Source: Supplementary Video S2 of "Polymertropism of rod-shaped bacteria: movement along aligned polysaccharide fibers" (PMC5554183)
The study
The authors place drops of the rod-shaped, surface-motile soil bacterium Myxococcus xanthus on nutrient gels (agar or κ-carrageenan) that are either left alone or squeezed by a piece of plastic tubing pushed between the gel and the dish wall. They test how the physical state of the gel affects the movement of cells and the spreading of colonies.

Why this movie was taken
It is one of the uncompressed controls, filmed at the top edge of a colony; companion movies show the side edge, and colonies on compressed gel. Groups of cells at the colony edge are called flares in the paper. Single greyscale panel from an inverted light microscope, with no fluorescent marker or colour code. Time lapse of the first 12 h of growth; the methods give one image per minute, but many frames in the file are repeats, so the exact step per frame is unsure. No clock or scale bar is printed; the field is 3.7 mm wide.

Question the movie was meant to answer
On uncompressed gel, how do flares at the colony's top edge move over 12 h, in which directions, and for how long does each persist?

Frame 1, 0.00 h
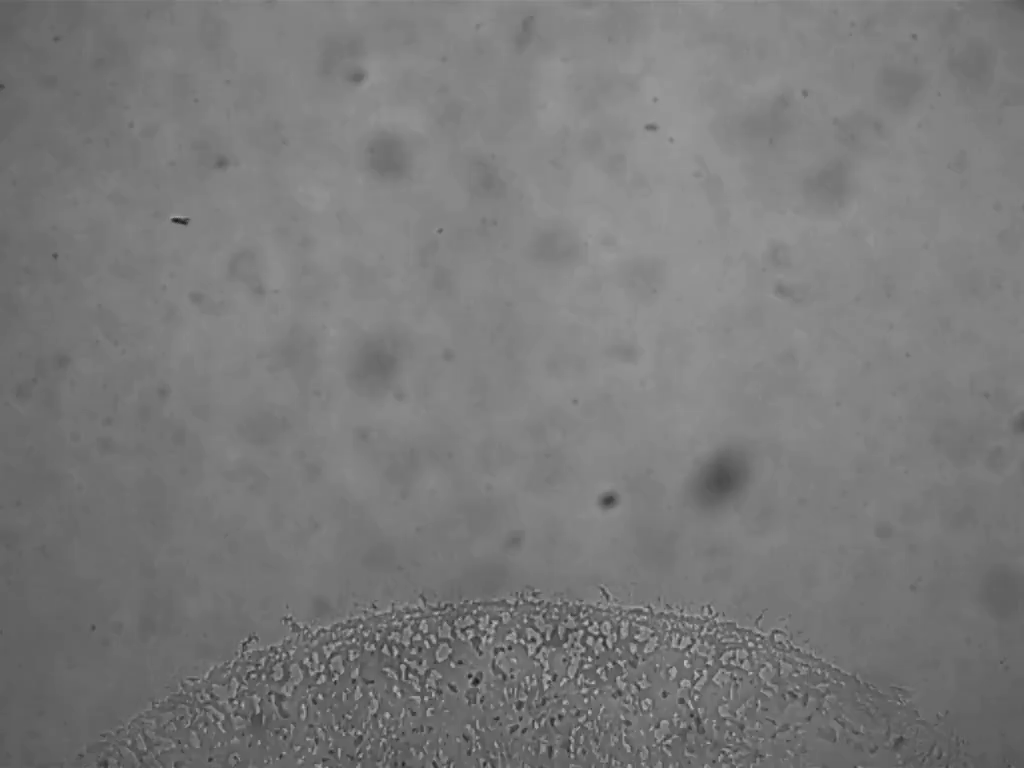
Myxococcus xanthus cells have been placed as a drop on a nutrient gel, and the arc is the edge of the young colony facing bare gel. Each rod is only several micrometres long, so at this scale we mostly follow groups rather than individuals. From other work, these cells move by two engines: type IV pili at the leading pole, which extend, stick and retract to pull cells along in groups, and gliding, driven by Agl–Glt adhesion complexes that push against the surface. Cells also reverse by swapping their poles, lay down slime trails that others follow, and stick together through exopolysaccharide, so neighbours tend to align and advance as flares. Because they can sense and follow the grain of a stressed gel, this uncompressed control asks what flares do when no direction has been imposed: where they head and how long each lasts.

At the start, the colony is a thin, patchy layer, its cells gathered into small clumps and networks with gaps between them, and packed more closely along the rim, probably where the drying drop deposited them. A few groups already project roughly 50–70 µm past the rim, so spreading may have just begun, though one frame cannot show movement. The gel beyond holds no recognisable flares; its scattered dark spots are probably debris or out-of-focus specks.

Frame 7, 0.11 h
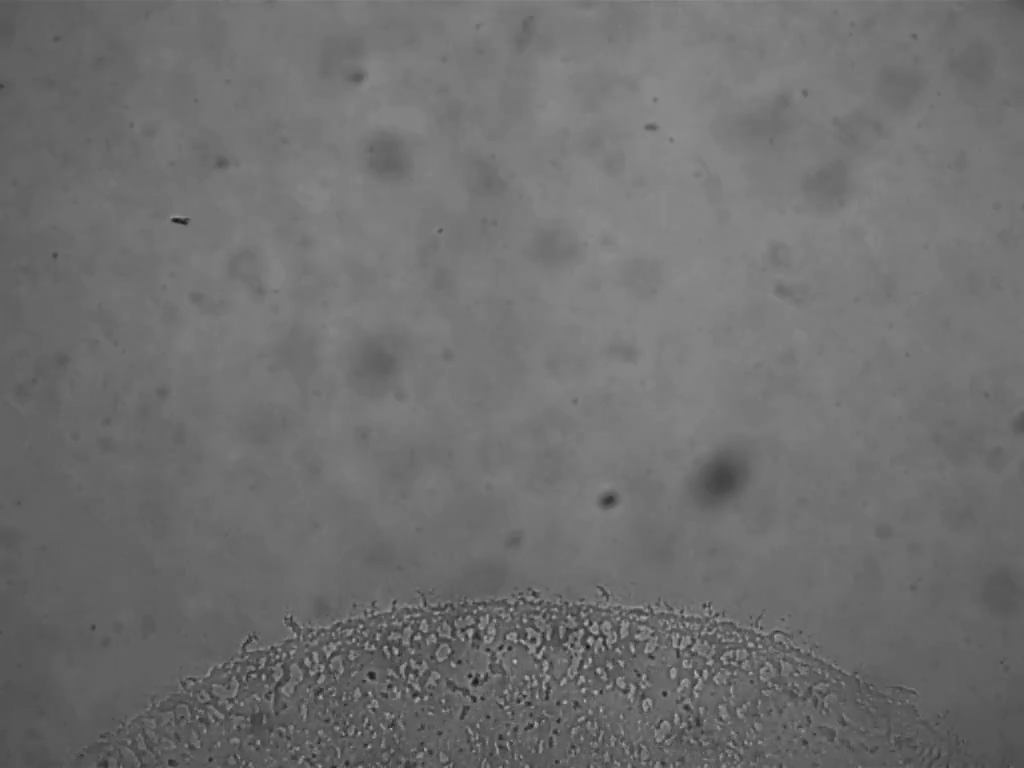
The colony has not yet advanced measurably: after about 6–7 minutes the rim and the small groups projecting from it are in nearly the same places, with no new flare on the bare gel. That fits the cells' speed. In other work M. xanthus moves at roughly one to a few micrometres per minute and often reverses, so even steady outward travel would carry a group only about 5–25 µm, and reversals would cancel much of that. The projections noted earlier could therefore still be either young flares or cells left there by the drying drop.

Behind the rim, the patchy layer is changing subtly. Some strands between the gaps look thicker and more continuous, and a compact dark clump appears within the network and persists. Cells are probably drawing together through pili and exopolysaccharide, although remaining liquid soaking into the gel could also shift them. The overall dimming is probably illumination, not growth.

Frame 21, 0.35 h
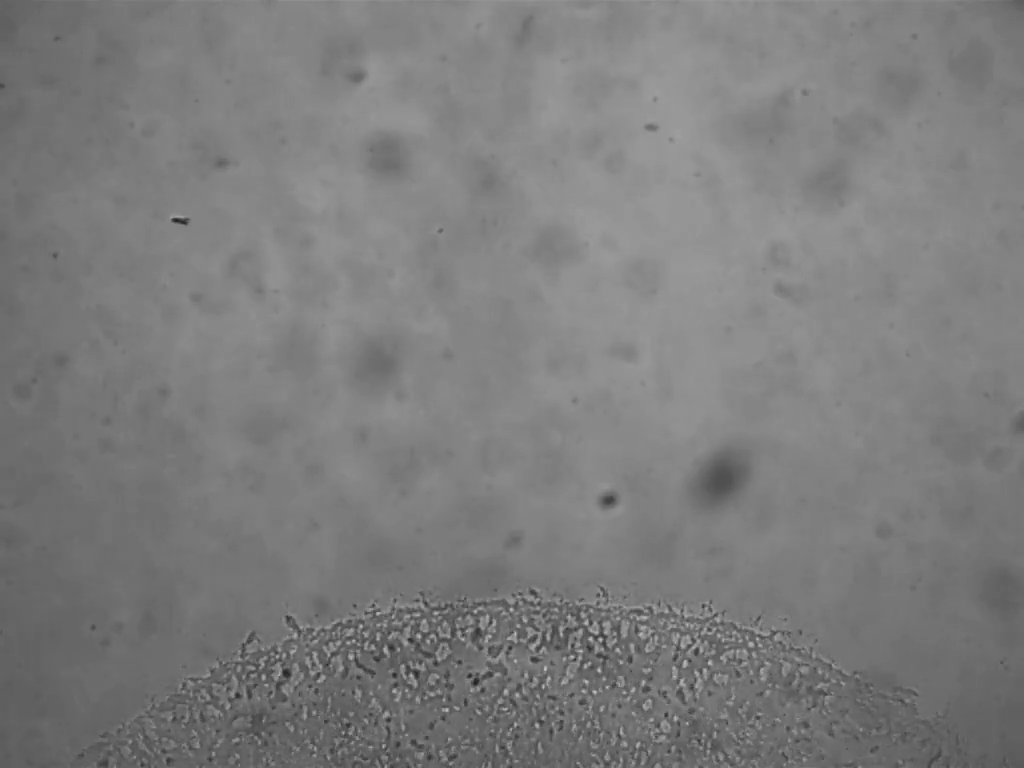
The cells are rearranging inside the colony before the colony expands. Over these 14 minutes the rim stays put within about 10–20 µm, but just behind it the lacy network of strands and gaps is gradually remodelled. Thin bridges give way to thicker, denser cords and short elongated clusters, some pointing roughly toward the rim, and several gaps change shape. Because this continues steadily while the edge holds still, active gathering by the cells now looks likelier than liquid soaking into the gel, though drying could still contribute. Probably pili catch exopolysaccharide on neighbouring cells and retract, drawing rods into aligned groups.

At the rim, most of the projections persist at their original bases. A few become more compact or change shape slightly, which suggests that they contain motile cells, but none clearly lengthens. Frequent reversals and cohesion with the cells behind could hold them back. No flare has yet committed to a direction on the bare gel.

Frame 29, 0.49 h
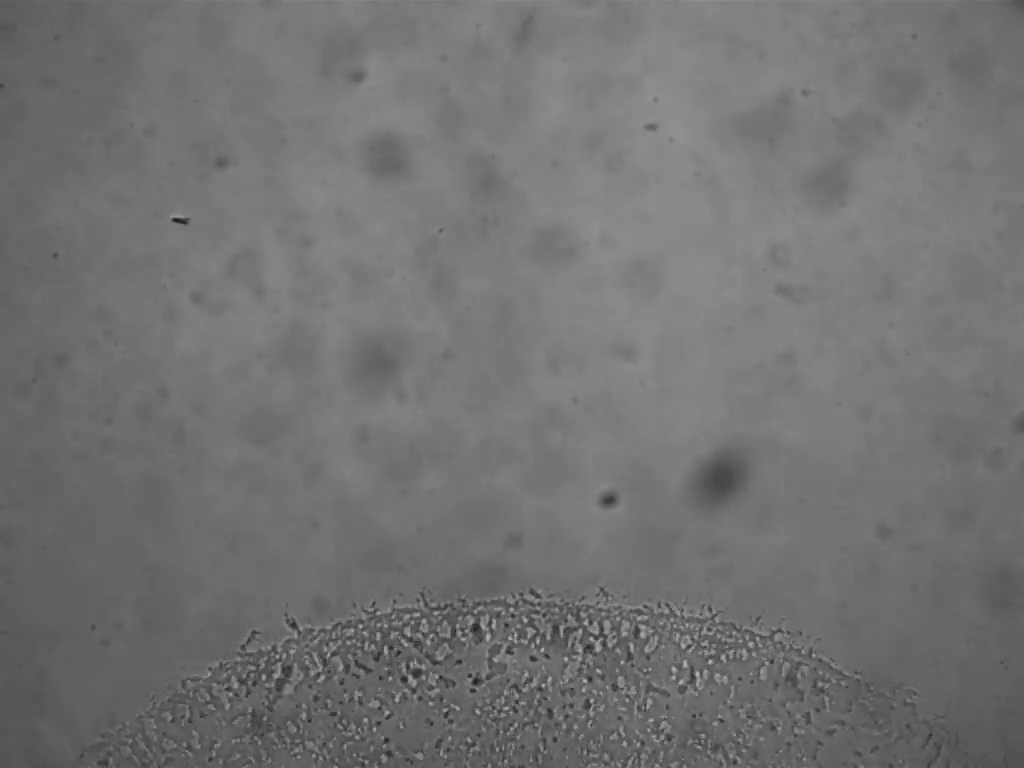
The cells are still gathering into compact groups inside the colony, while the colony edge has not moved measurably in these 8 minutes. Behind the rim, one loose, irregular cluster rounds up into a darker clump about 40–50 µm across and stays that way. Other clusters thicken nearby, and a gap next to them looks wider and emptier. Growth cannot explain this, because M. xanthus takes several hours to divide, so existing cells must be moving or being drawn together. Darkening probably means that rods are piling into more than one layer, held by exopolysaccharide and pulled in by pili, though focus also affects contrast.

The larger projections keep their bases. One on the rim's flank looks slightly broader and more hooked, and another near the crest looks more branched, but neither gains clear length. Their cells are probably shuffling and reversing within the group, so local motility has not yet become net outward travel.

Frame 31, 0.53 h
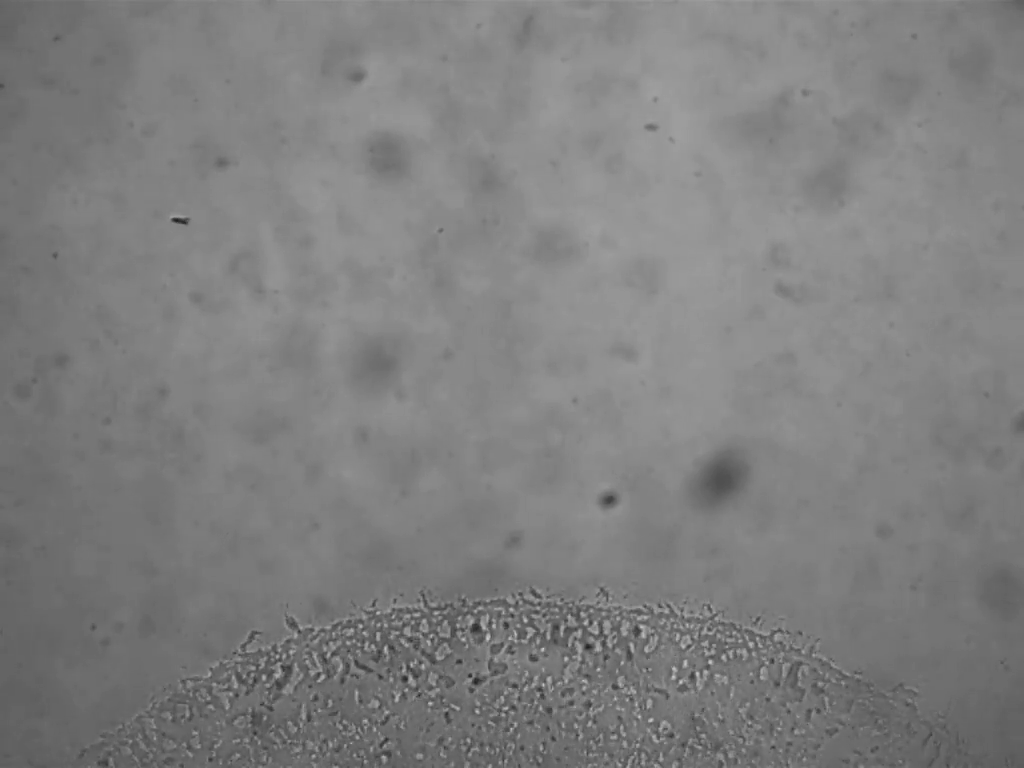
The cells keep reshuffling inside the colony, while its edge holds still. In these 2–3 minutes a group would travel only a few micrometres to perhaps 10 µm, so the unmoved rim says little about whether the cells can spread. The two largest projections on the flank keep their bases and reach. The hooked one looks slightly thicker at its tip, probably from cells shifting within it, but this is too small to count as advance.

Just behind that flank, a compact dark cluster now looks more drawn out and joined to its neighbours, and a nearby oblique cord looks more continuous. Some small dark clumps farther inside look looser, while others persist. If these differences last, gathering is not one-way: reversing cells may leave a pile as readily as they join it, with pili and exopolysaccharide holding groups only temporarily. The field also brightened, so faint changes in darkness alone are weak evidence.

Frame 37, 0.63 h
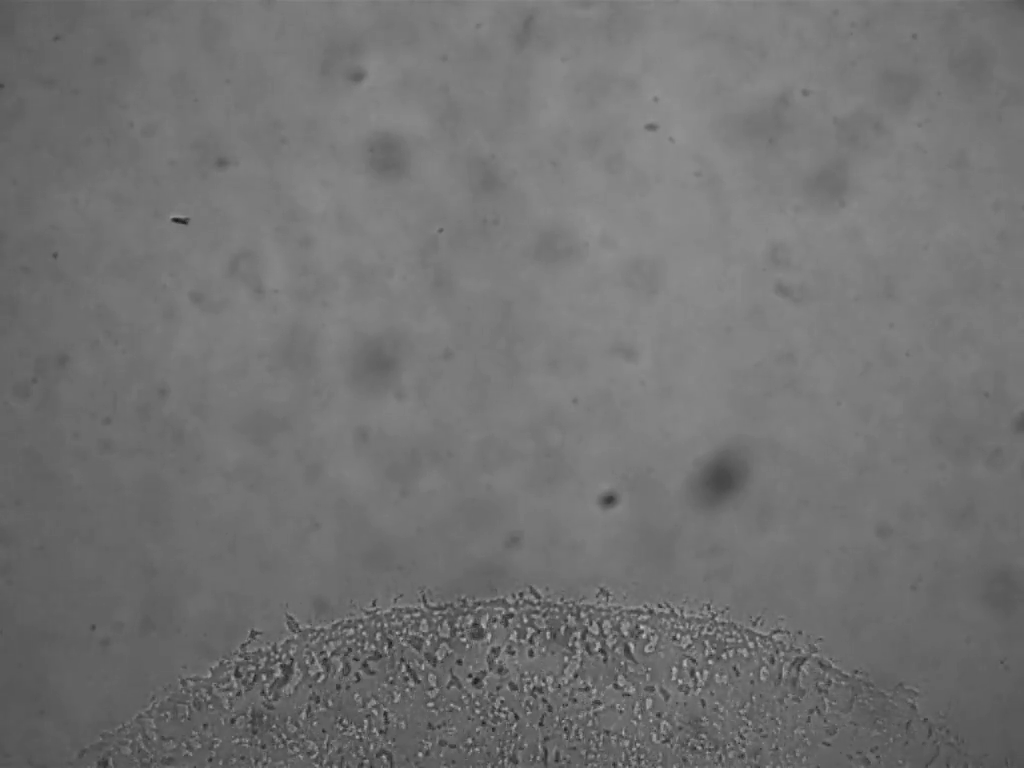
The cells stay confined to the colony and keep rearranging locally, with no net outward travel in these six minutes or so. The rim keeps its line, and the flank projections and the branched group at the crest keep their bases and reach. Their cells have had time to move perhaps 5–25 µm, so reversals and cohesion to neighbours could still be cancelling any advance. The hooked flank group looks slightly more compact, which would fit cells drawing together, but it has not extended.

Behind the crest, the large clump persists but turns broader, paler and less sharply round, while short cords nearby shift their outlines around the gaps. Deeper in, a small round clump that was still dense at 0.53 h comes apart within minutes and has not re-formed by 0.63 h. The loss stands out against its own surroundings, so it is not the changing illumination: cells probably reverse out of a pile as readily as they join it. On the opposite flank the reverse happens, as cords just inside the rim thicken and darken. Pili and exopolysaccharide probably hold such groups only for a while. Flares still show no preferred direction.

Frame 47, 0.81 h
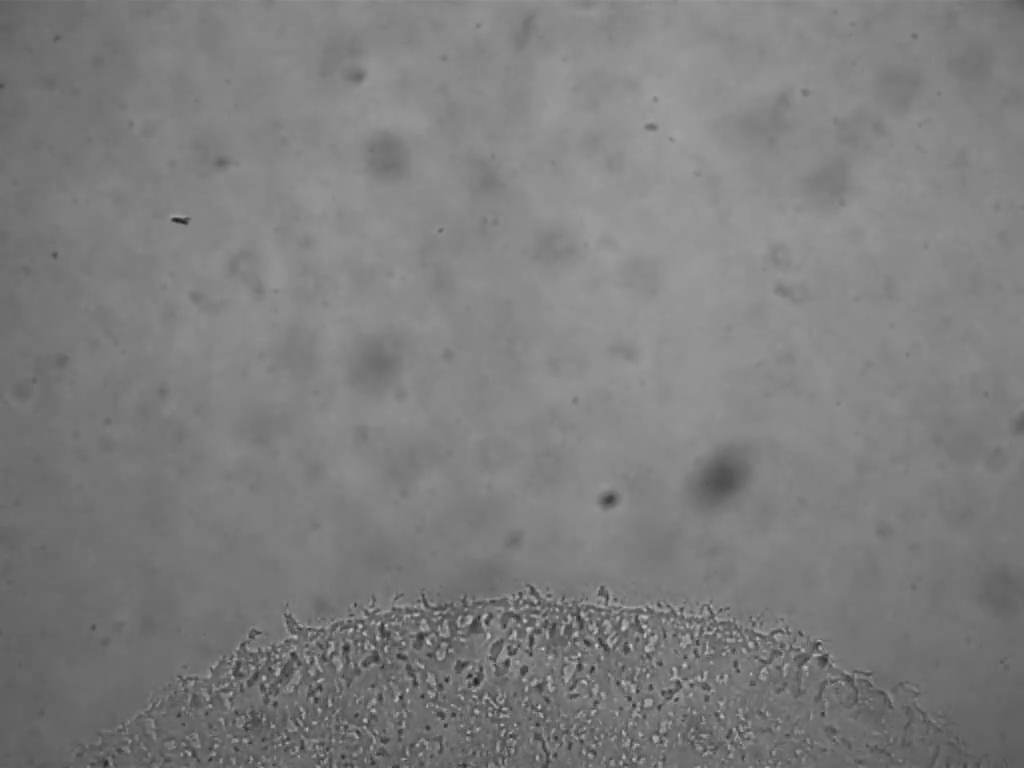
The cells now mass against the rim at one place, on the flank opposite the two large projections. Over these 11 minutes the cords there gather into a compact, dark body roughly 40 µm across just inside the rim, and the rim beside it bulges slightly, while most of the edge gains only about 4 µm. Cells cannot divide that fast, so rods are probably being drawn together from the network behind, perhaps piling into more than one layer held by exopolysaccharide. A cohesive group may have to form before it can push past the rim, but one such group is not yet a flare.

The two large projections keep their bases and their reach to within about 7 µm, so the tapering tip of the one nearer the crest is not yet outward travel. The branched crest group draws into a more compact shape without advancing.

Behind the crest, the large clump stays dense but is drawn out into a wedge and shifts roughly 20–30 µm toward the rim. That is 2–3 µm per minute, within the range known for this species, so the pile is probably moving as a group, its cells held together by pili and exopolysaccharide. Cells inside the colony can therefore travel outward before its edge does.

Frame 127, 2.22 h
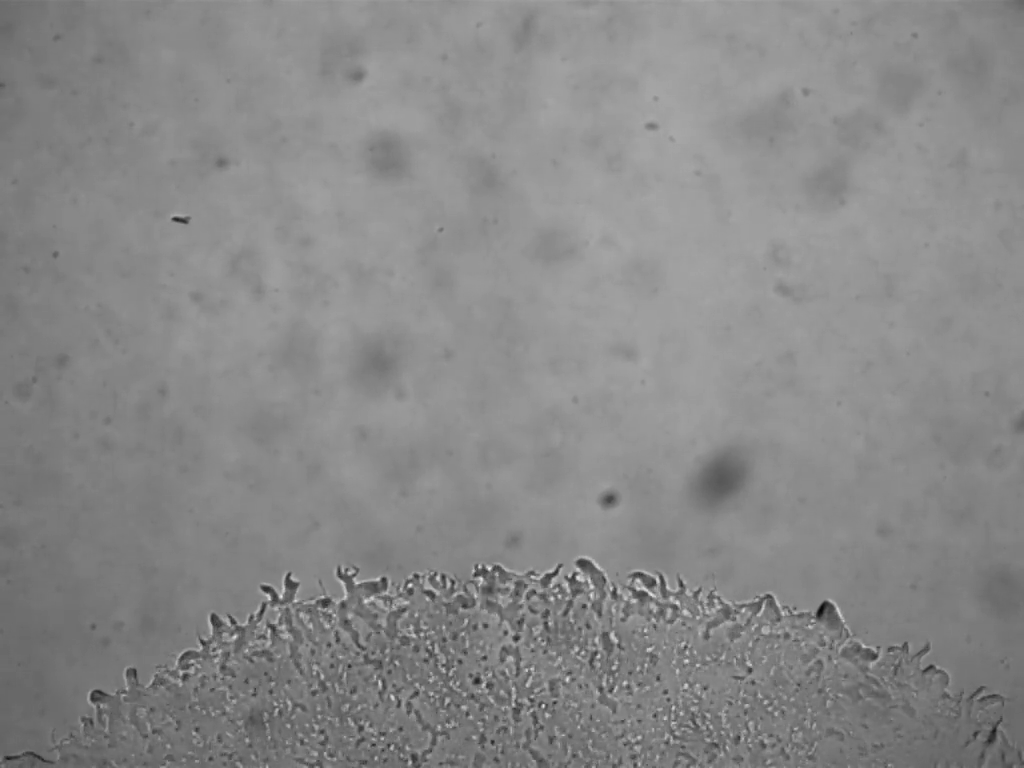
The colony has switched from local reshuffling to spreading: groups all round the visible edge are now pushing onto bare gel as flares. Little is gained until about 1.3 h, then narrow projections become sturdy flares, with leading tips about 100–180 µm beyond the old rim by 2.2 h. Averaged over the interval, that is roughly 1–2 µm per minute, so cell movement must dominate, although some division may contribute.

The flares head broadly outward but lean, hook and fork, so no common direction is imposed across the edge. The larger flank projection, held back so far, begins to lengthen after about 1.1 h and persists throughout, now with a forked tip. On the opposite flank, the group that massed inside the rim pushes out as a hooked flare by about 1.3 h and becomes a dark wedge, probably from rods piling into several layers. Near the crest, slender spikes broaden into blunt, bent lobes within about 14 minutes.

Behind them, the dense clumps thin out and cords run into several flares. Cells are probably feeding forward, with pili and exopolysaccharide keeping them together.

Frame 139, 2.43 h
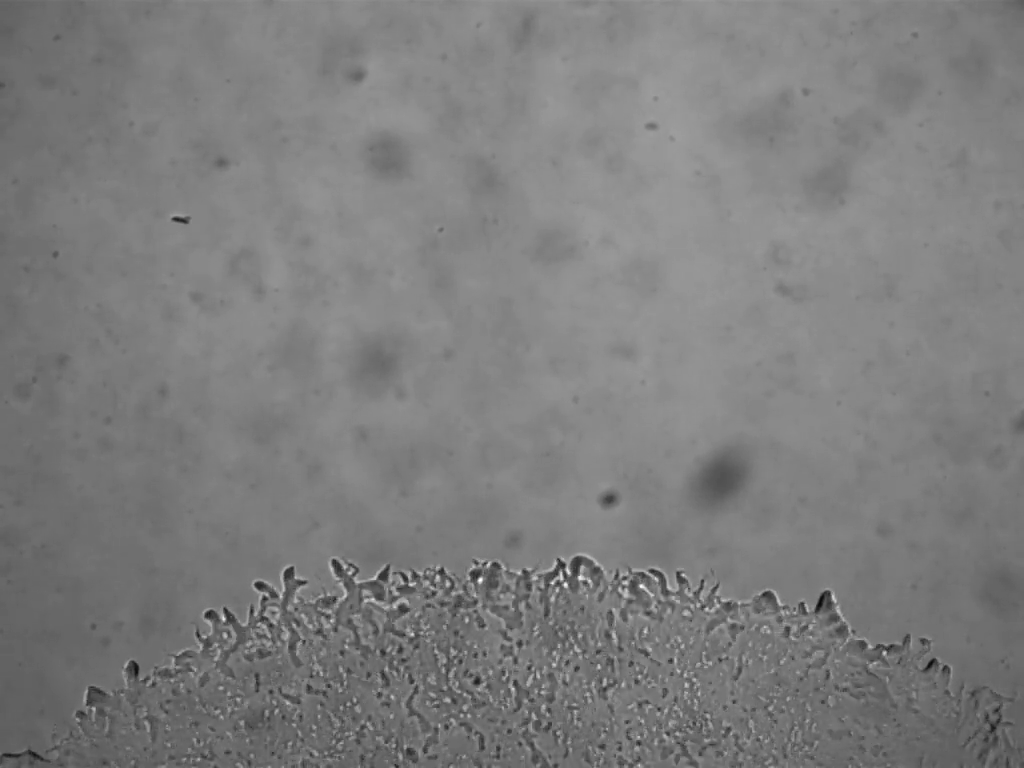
Established flares keep advancing, but unevenly. In about 13 minutes several tips on both flanks gain roughly 25–35 µm, or 2–3 µm per minute, still at the pace of cell movement and too fast for growth. The broad lobe near the crest gains only about 10 µm while rounding up, so its cells are probably turning or reversing rather than travelling outward. Flares on the two flanks point away from the colony in different directions, as expected if no gel grain guides them.

Most large flares survive the interval, but their tips are remodelled. On one flank, one arm of a forked flare broadens and takes the lead, while the blunt, bent lobe beside it becomes a pointed spike. On the other flank, a peaked flare becomes rounded. Leading cells probably regroup as pili pull them along neighbours, so a flare can outlast its tip's shape and heading. Behind the first flank, thicker cords run into the flare bases, consistent with cells feeding forward.

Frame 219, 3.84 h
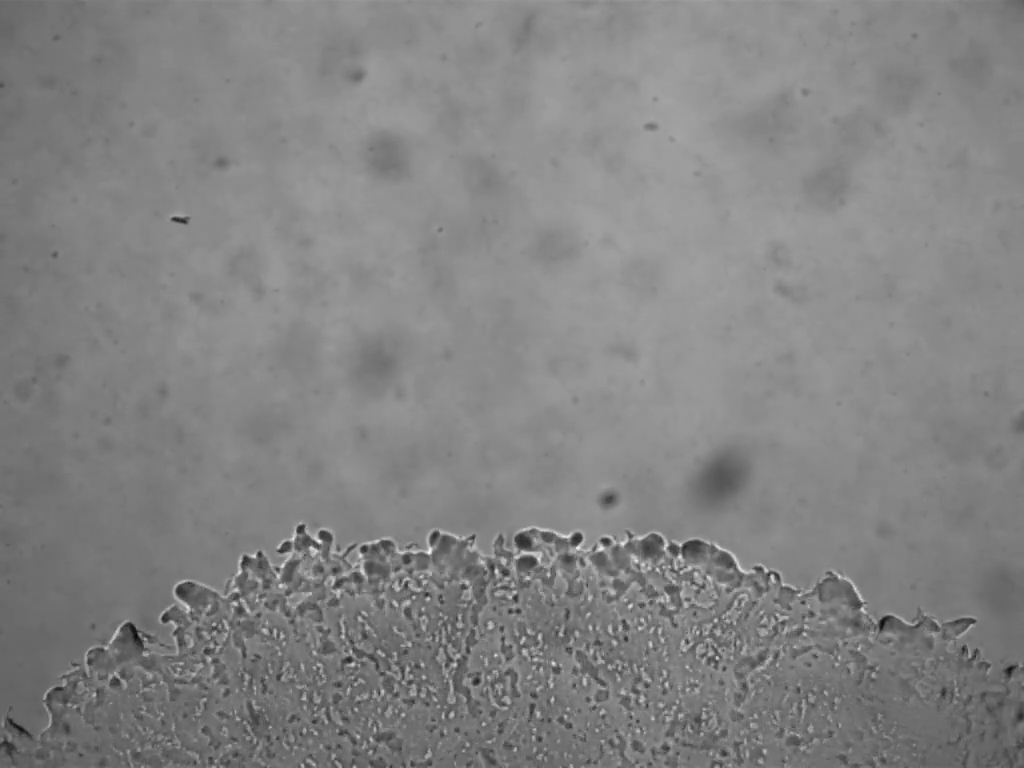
The colony keeps spreading, but many flares now widen and merge rather than remain separate fingers. Much of the edge gains roughly 80–130 µm in 85 minutes, about 1–1.5 µm per minute, slower than the fastest tips earlier. Beside the crest, a row of slender spikes thickens and joins by about 3.6 h into a broad, smooth-fronted lobe. Cells arriving from behind are probably filling the spaces between flares, while pili and exopolysaccharide bind neighbouring groups together; division may add some cells.

Persistence varies. The dark wedge on one flank survives, swelling into a rounded head by about 2.9 h, but then hardly advances and finally flattens into a wide front, probably because its cells spread sideways or reverse. The broad crest lobe also lasts, drifting sideways and spreading along the rim. Many thin spikes lose their identity within 30–60 minutes, so merging, as well as retreat, can end a flare. Headings remain broadly outward around the arc, with local turns, and no common direction emerges.

